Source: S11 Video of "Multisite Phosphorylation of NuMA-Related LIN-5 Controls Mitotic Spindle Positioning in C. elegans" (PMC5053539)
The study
The authors use CRISPR/Cas9 to change single phosphorylated residues of LIN-5, a relative of mammalian NuMA, and test what this does to the spindle, to cell division and to the motor protein dynein in worm embryos.

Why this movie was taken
It is the control, with wild-type LIN-5, for films of meiotic embryos with depleted or altered LIN-5. The embryo carries mcherry::dhc-1 (dynein heavy chain tagged at its own gene) and gfp::tubulin. This file shows only the mCherry::DHC-1 channel, in grey: brighter means more tagged dynein. The tubulin channel and the merge are separate videos. Embryos were dissected from adults and filmed live at 20°C by wide-field microscopy with a 100x lens, one frame every 10 s (36 frames). These are unprocessed images, one panel, anterior to the left; black corners are outside the image. No clock or scale bar is printed. The video caption mentions no RNAi treatment.

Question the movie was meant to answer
Where is dynein in the embryo during a meiotic division, and does its distribution change over time?

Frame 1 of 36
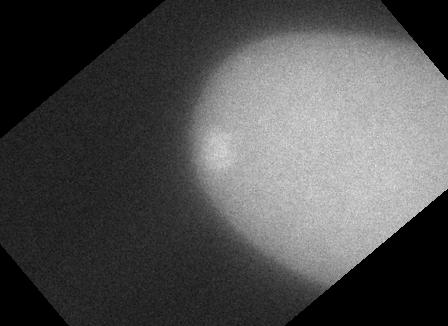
The cell is a newly fertilised C. elegans embryo still finishing the oocyte's meiosis, and most of its dynein is dispersed through the cytoplasm while an extra pool is gathered on what is almost certainly the meiotic spindle. mCherry::DHC-1 fills the anterior half of the embryo and is distinctly brighter in a compact patch just under the anterior cortex, where the oocyte chromosomes normally divide. Tubulin is not shown here, so position and size identify the spindle.

From other work, this small spindle forms without centrosomes, lies parallel to the cortex in metaphase, then shortens and turns one pole to the cortex after the anaphase-promoting complex becomes active, so that half of the chromosomes can be discarded in a polar body. LIN-5, with ASPM-1 and calmodulin, recruits dynein to the poles, and dynein drives the rotation. This wild-type LIN-5 control shows how dynein normally redistributes.

At this moment dynein is spread over the whole patch, with no distinct pair of poles and no cortical band above the cytoplasmic level. That fits a spindle before rotation, though wide-field blur or an end-on view could hide polar foci. One frame cannot distinguish meiosis I from II.

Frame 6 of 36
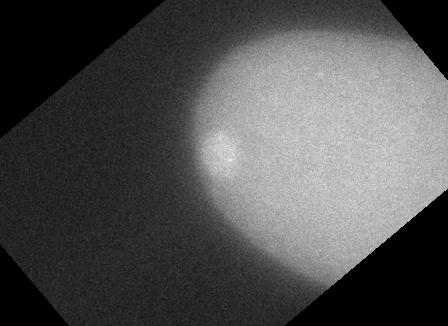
Over these 50 s the meiotic spindle region holds more dynein relative to the surrounding cytoplasm, while remaining just beneath the anterior cortex. It is not fixed there: it shifts back and forth along the cortex by up to about a quarter of its length, although the embryo itself barely moves, so it is only loosely held. The mCherry::DHC-1 patch is faint and soft-edged for the first 20 s. From about 30 s it becomes brighter, somewhat larger and better outlined, slightly longer along the cortex than across it. Dynein is probably binding spindle microtubules, and perhaps chromosomes, from the large cytoplasmic pool, which shows no obvious loss. The spindle drifting into focus could produce part of the same change.

Dynein still occupies the whole patch instead of two poles, and no cortical band has formed, so nothing here shows that rotation has begun. A small bright spot at the patch's inner edge appears only in the latest frame. It could be the first local clustering of dynein, but one frame cannot separate that from a passing particle or noise, and it should not yet be called a pole.

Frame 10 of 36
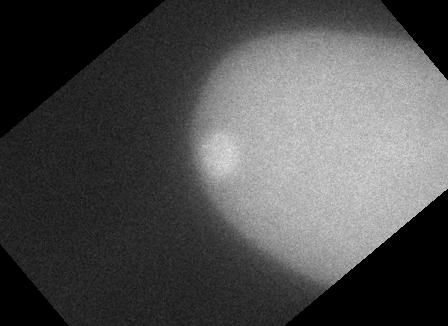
Over these 40 s the meiotic spindle keeps its dynein but does not visibly reorganise it. The mCherry::DHC-1 patch stays clearly above the cytoplasmic level and remains just beneath the anterior cortex, so the gain described earlier has levelled off into a plateau. The dynein on the spindle is probably exchanging with the large cytoplasmic pool, with binding and release roughly balanced, although total intensity alone cannot show that turnover.

The small bright spot at the inner edge is gone within 10 s and does not return, so it was a passing particle or noise, not an early pole. Dynein still fills the whole patch, without paired poles or a cortical band.

The patch looks somewhat rounder and more evenly filled in the latest frame. That would fit the start of spindle shortening before rotation, but its outline varies about as much between neighbouring frames, so neither shortening nor rotation is established yet.

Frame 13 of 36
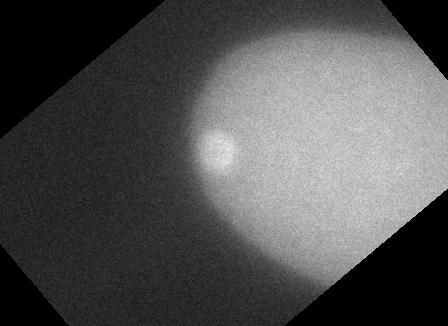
The meiotic spindle keeps its dynein close to the plateau over these 30 s, with a modest rise only in the latest frame. The mCherry::DHC-1 patch changes little at first, then stands out somewhat more strongly from a steady cytoplasm and looks slightly more compact, with its outer side close against the anterior cortex. A single frame cannot show whether this rise will last. If the spindle were shortening, the same bound dynein would be packed into a smaller volume; new binding from the cytoplasm, or a small focus change, would look similar.

The rounder shape noted earlier did not hold: the patch was again longer along the cortex 10 s ago and is rounder only now, so shortening remains a guess. Dynein is somewhat uneven along the inner side, but the brightest point shifts from frame to frame, which argues against a stable pole. No paired poles or cortical band are visible, so there is still no evidence that rotation has started.

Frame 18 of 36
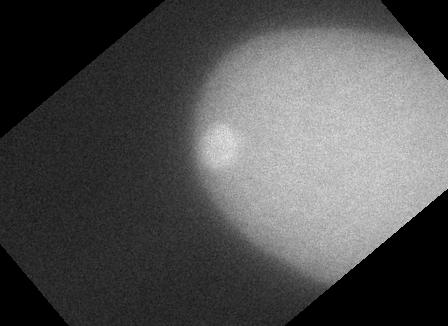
The meiotic spindle holds a steady load of dynein over these 50 s and does not start to reorganise it. The mCherry::DHC-1 patch stays well above the cytoplasm and is still slightly longer along the cortex than across it. The extra brightness and compactness at the end of the last interval did not build into a trend, which suggests ordinary variation around a plateau.

Dynein now fills the patch rather evenly, without lasting bright points, paired poles or a cortical band. The spindle shifts slightly along the anterior cortex, but the embryo's outline moves partly the same way, so this is not clear evidence of spindle transport.

A persistent, diffusely labelled spindle fits one still waiting, probably in metaphase, before the anaphase-promoting complex triggers shortening and rotation. Without tubulin or chromosomes, that stage remains an inference, and an end-on view could still hide the poles.

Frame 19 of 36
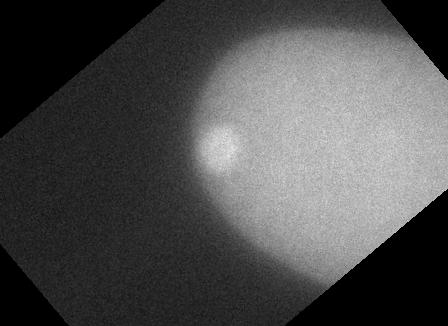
The meiotic spindle keeps its dynein over these 10 s without a clear reorganisation. The mCherry::DHC-1 patch stays just beneath the anterior cortex and still fills its whole area, with no paired poles and no cortical band. It looks slightly rounder and stands out a little more from the cytoplasm than it did 10 s ago, but similar changes have come and gone earlier, so this cannot yet be called shortening.

If spindle shortening is beginning, the rounder outline and stronger contrast should persist, and dynein should then gather at the poles as the spindle turns. For now the simpler reading is that the spindle is still waiting, probably in metaphase, while bound dynein exchanges with the cytoplasmic pool. Small changes in focus could account for the difference between these two frames.

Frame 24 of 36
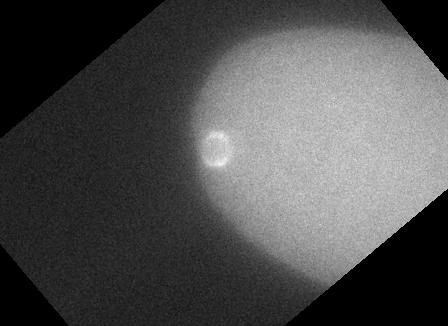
The meiotic spindle is now reorganising: it shrinks, then dynein leaves its interior and gathers at its periphery, most strongly at the two ends that lie along the anterior cortex. The mCherry::DHC-1 patch becomes smaller over the first 30 s while still filled. In the next 10 s its centre dims and a rim appears, which sharpens in the latest frame into two brighter caps joined by fainter sides.

The caps are probably the poles of a shortened spindle still parallel to the cortex, so rotation has not visibly begun. In other work, anaphase-promoting complex activity lowers CDK-1 activity, letting dynein and dynactin accumulate at poles with LIN-5 just before rotation. That switch fits this speed, though it is not seen directly. Sharper focus may help reveal the rim but would not easily explain the sustained shrinkage. The continuous sides leave an oblique view possible.

The waiting reading at frame 19 probably described the very end of that phase.

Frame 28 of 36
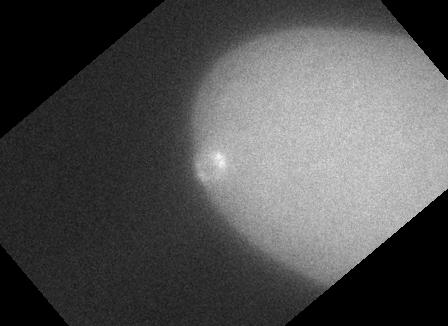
The meiotic spindle rotates, and its two dynein-rich ends swing apart as a pair: one moves to the anterior cortex, the other into the cytoplasm. The turn is already visible after 10 s and clearly oblique by 20 s. By 40 s the axis is nearly perpendicular to the local cortex, and the whole spindle has slid along it by somewhat under half its own length, farther than its earlier back-and-forth drift. This coordinated swing strongly supports reading the caps at frame 24 as poles.

Dynein leaves the sides of the spindle while the inner cap brightens, peaking after 30 s, and then condenses into a compact focus that is already somewhat dimmer. The outer cap looks thin and faint, partly because the cell thins toward its margin; measured against the local cytoplasm it keeps most of its dynein. The caps draw only slightly closer, by roughly a tenth.

In other work, dynein targeted to poles by LIN-5 promotes this turn (PMC8963883), which positions one chromosome set for a polar body. No extended cortical dynein band is visible here, but that does not locate the force: dynein at the poles could act, and a pull from the cortex on one pole, which others have proposed (PMC10775986), might need only dynein too weak or local to see in wide-field.

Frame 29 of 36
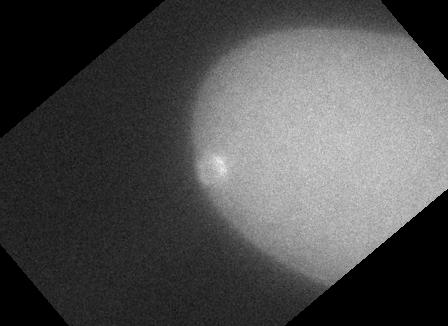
The meiotic spindle makes what looks like the last part of its turn, leaving one dynein-rich pole facing the cytoplasm and the other against the anterior cortex. The axis between the mCherry::DHC-1 caps shifts by perhaps 15 degrees over these 10 s, a small step compared with the main swing, and is now about perpendicular to the local cortex. The spindle also moves farther along the cortex, by about a fifth of its length, while the embryo stays still, so this is movement within the cell.

Dynein on the spindle has begun to decline: both caps, and the spindle total, are modestly lower than 10 s ago. The inner pole now looks like a short bar across the spindle axis. Poles built without centrosomes can be broad, so dynein may be spread over many microtubule ends, but a slight tilt or focus change could do the same. The outer cap fades further into the cortical edge, and the middle is less distinctly hollow, which may also be blur.

In other work the spindle shortens and rotates during anaphase A and elongates only afterwards, in anaphase B (PMC10775986). No chromosomes are labelled here, and the poles have not moved apart.

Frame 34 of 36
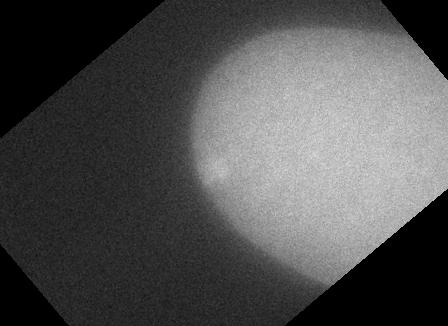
After rotation, the meiotic spindle gives up its polar dynein, so the strong concentration that accompanied the turn was transient. The inner pole is still a recognisable bar after 10 s but already dimmer, and it loses its outline over the next 20 s. By the end of these 50 s only a soft mCherry::DHC-1 patch remains at the anterior cortex, with half or less of the dynein present at the start, and the outer cap is no longer distinct.

Dynein is probably released into the cytoplasm as the poles are dismantled. In other work, dynein's pole enrichment falls by late anaphase (PMC8963883), the pole remnants lose microtubules, and later separation relies largely on microtubules between the chromosomes (PMC5684144). That fits this timing, but no chromosomes are labelled and no two separating masses are visible. Bleaching is unlikely to explain the loss because the cytoplasm does not dim. Defocus is also a poor explanation: in the separate tubulin film of this embryo, a compact, well-outlined microtubule mass stays at the same place, though it too weakens.

A faint spot deeper in the cytoplasm late in this interval is too weak to interpret.

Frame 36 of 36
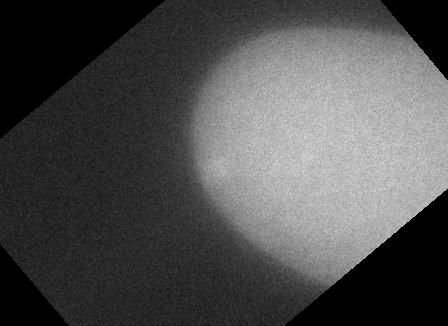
The meiotic spindle keeps losing its dynein, at much the same pace as before. Over these last 20 s the small mCherry::DHC-1 patch at the anterior cortex fades further, to just above the cytoplasmic level, with no distinct pole. This continues the same release, probably as the acentrosomal poles disassemble in anaphase. The cytoplasm stays nearly as bright, which argues against bleaching, and the separate tubulin film of this embryo still shows a compact microtubule mass here, so dynein is leaving a spindle that persists and has not simply dropped out of focus. No separating masses or polar body are visible, so completion of the division is not shown.

The faint deeper spot persists in roughly the same place, so it is not just noise, but it could be a particle or an optical artefact.

Overall, wild-type dynein is first diffuse on the spindle, then concentrates at its poles around shortening and rotation, and is nearly gone about 80 s after the turn. That timing fits a brief concentration at the poles for rotation, but one control embryo cannot by itself show that LIN-5 is responsible.

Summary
The fertilised embryo uses dynein to turn its small, centrosome-free meiotic spindle so that one chromosome set can enter a polar body. From 0 to 180 s, mCherry::DHC-1 fills the spindle diffusely just beneath the anterior cortex, rising after about 30 s and then holding roughly steady, while most dynein remains cytoplasmic. This probably represents metaphase. From 180 to 230 s the spindle shrinks, and dynein clears its interior and gathers in two caps at its ends. Between about 240 and 280 s the caps swing until their axis is about perpendicular to the cortex, and the inner cap becomes the brightest dynein site, peaking at 260 s. Dynein then fades from about 280 s to the end, leaving a faint patch at 350 s.

In other work, anaphase-promoting complex activation lowers CDK-1 activity, the spindle shortens and rotates during anaphase A (PMC10775986), and LIN-5 targets dynein to the poles for rotation (PMC8963883). This sequence fits that mechanism, but chromosomes, tubulin and LIN-5 are not visible in this channel, and neither is a polar body.

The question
The movie clearly shows that dynein's distribution changes. Dynein is cytoplasmic throughout, with an extra pool spread over the spindle before rotation (frames 1, 13 and 19). It then concentrates in opposite caps (frame 24), stays there through the turn (frames 24 to 28) and still marks the inner cap strongly in frame 29. Half or more of the pool left at frame 29 is lost by frame 34, and little remains in frame 36. No extended cortical band appears, although weak cortical dynein could be hidden by wide-field blur. Reading the caps as poles rests on their paired swing and on the separate tubulin and merge films of this embryo, where they sit at the two ends of the spindle microtubules. A compact tubulin mass also outlasts most of the dynein, so loss of focus does not explain the fading. In the paper's film of a LIN-5-depleted embryo, the dynein patch fades in place without comparable bright paired caps, which agrees with a role for LIN-5, but one embryo of each kind cannot prove it. Whether this is meiosis I or II is not settled; a faint tubulin speck at the cortex early in the tubulin film could be a first polar body, which would favour meiosis II.

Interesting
1. Dynein leaves the spindle interior before the turn begins (frames 19 to 24), while the total on the spindle stays about the same. Spindle-bound dynein may move poleward, or be released and rebind at the poles. The clearing is fairly certain, the route unknown. Photoconverting dynein inside the spindle would show whether the same molecules reach the poles.

2. The inner cap looks much brighter than the cortical cap after rotation (frames 28 and 29), but above the local cytoplasm it is only about a fifth to a third stronger; the cell's thin margin exaggerates the contrast. Contact with the cortex might remove dynein, or the inner pole might retain more. Tilt and focus could explain what remains. Fast confocal stacks with a spindle-pole marker such as ASPM-1 would measure dynein at each pole.

3. The spindle slides along the cortex while turning (compare frames 24 and 29). Unequal pulling, or cytoplasmic streaming, might carry it. I am fairly sure of the movement, since it goes well beyond the spindle's earlier back-and-forth drift while the embryo hardly moves, but unsure of its cause. Tracking yolk granules and spindle together, with and without kinesin-1, would test streaming.

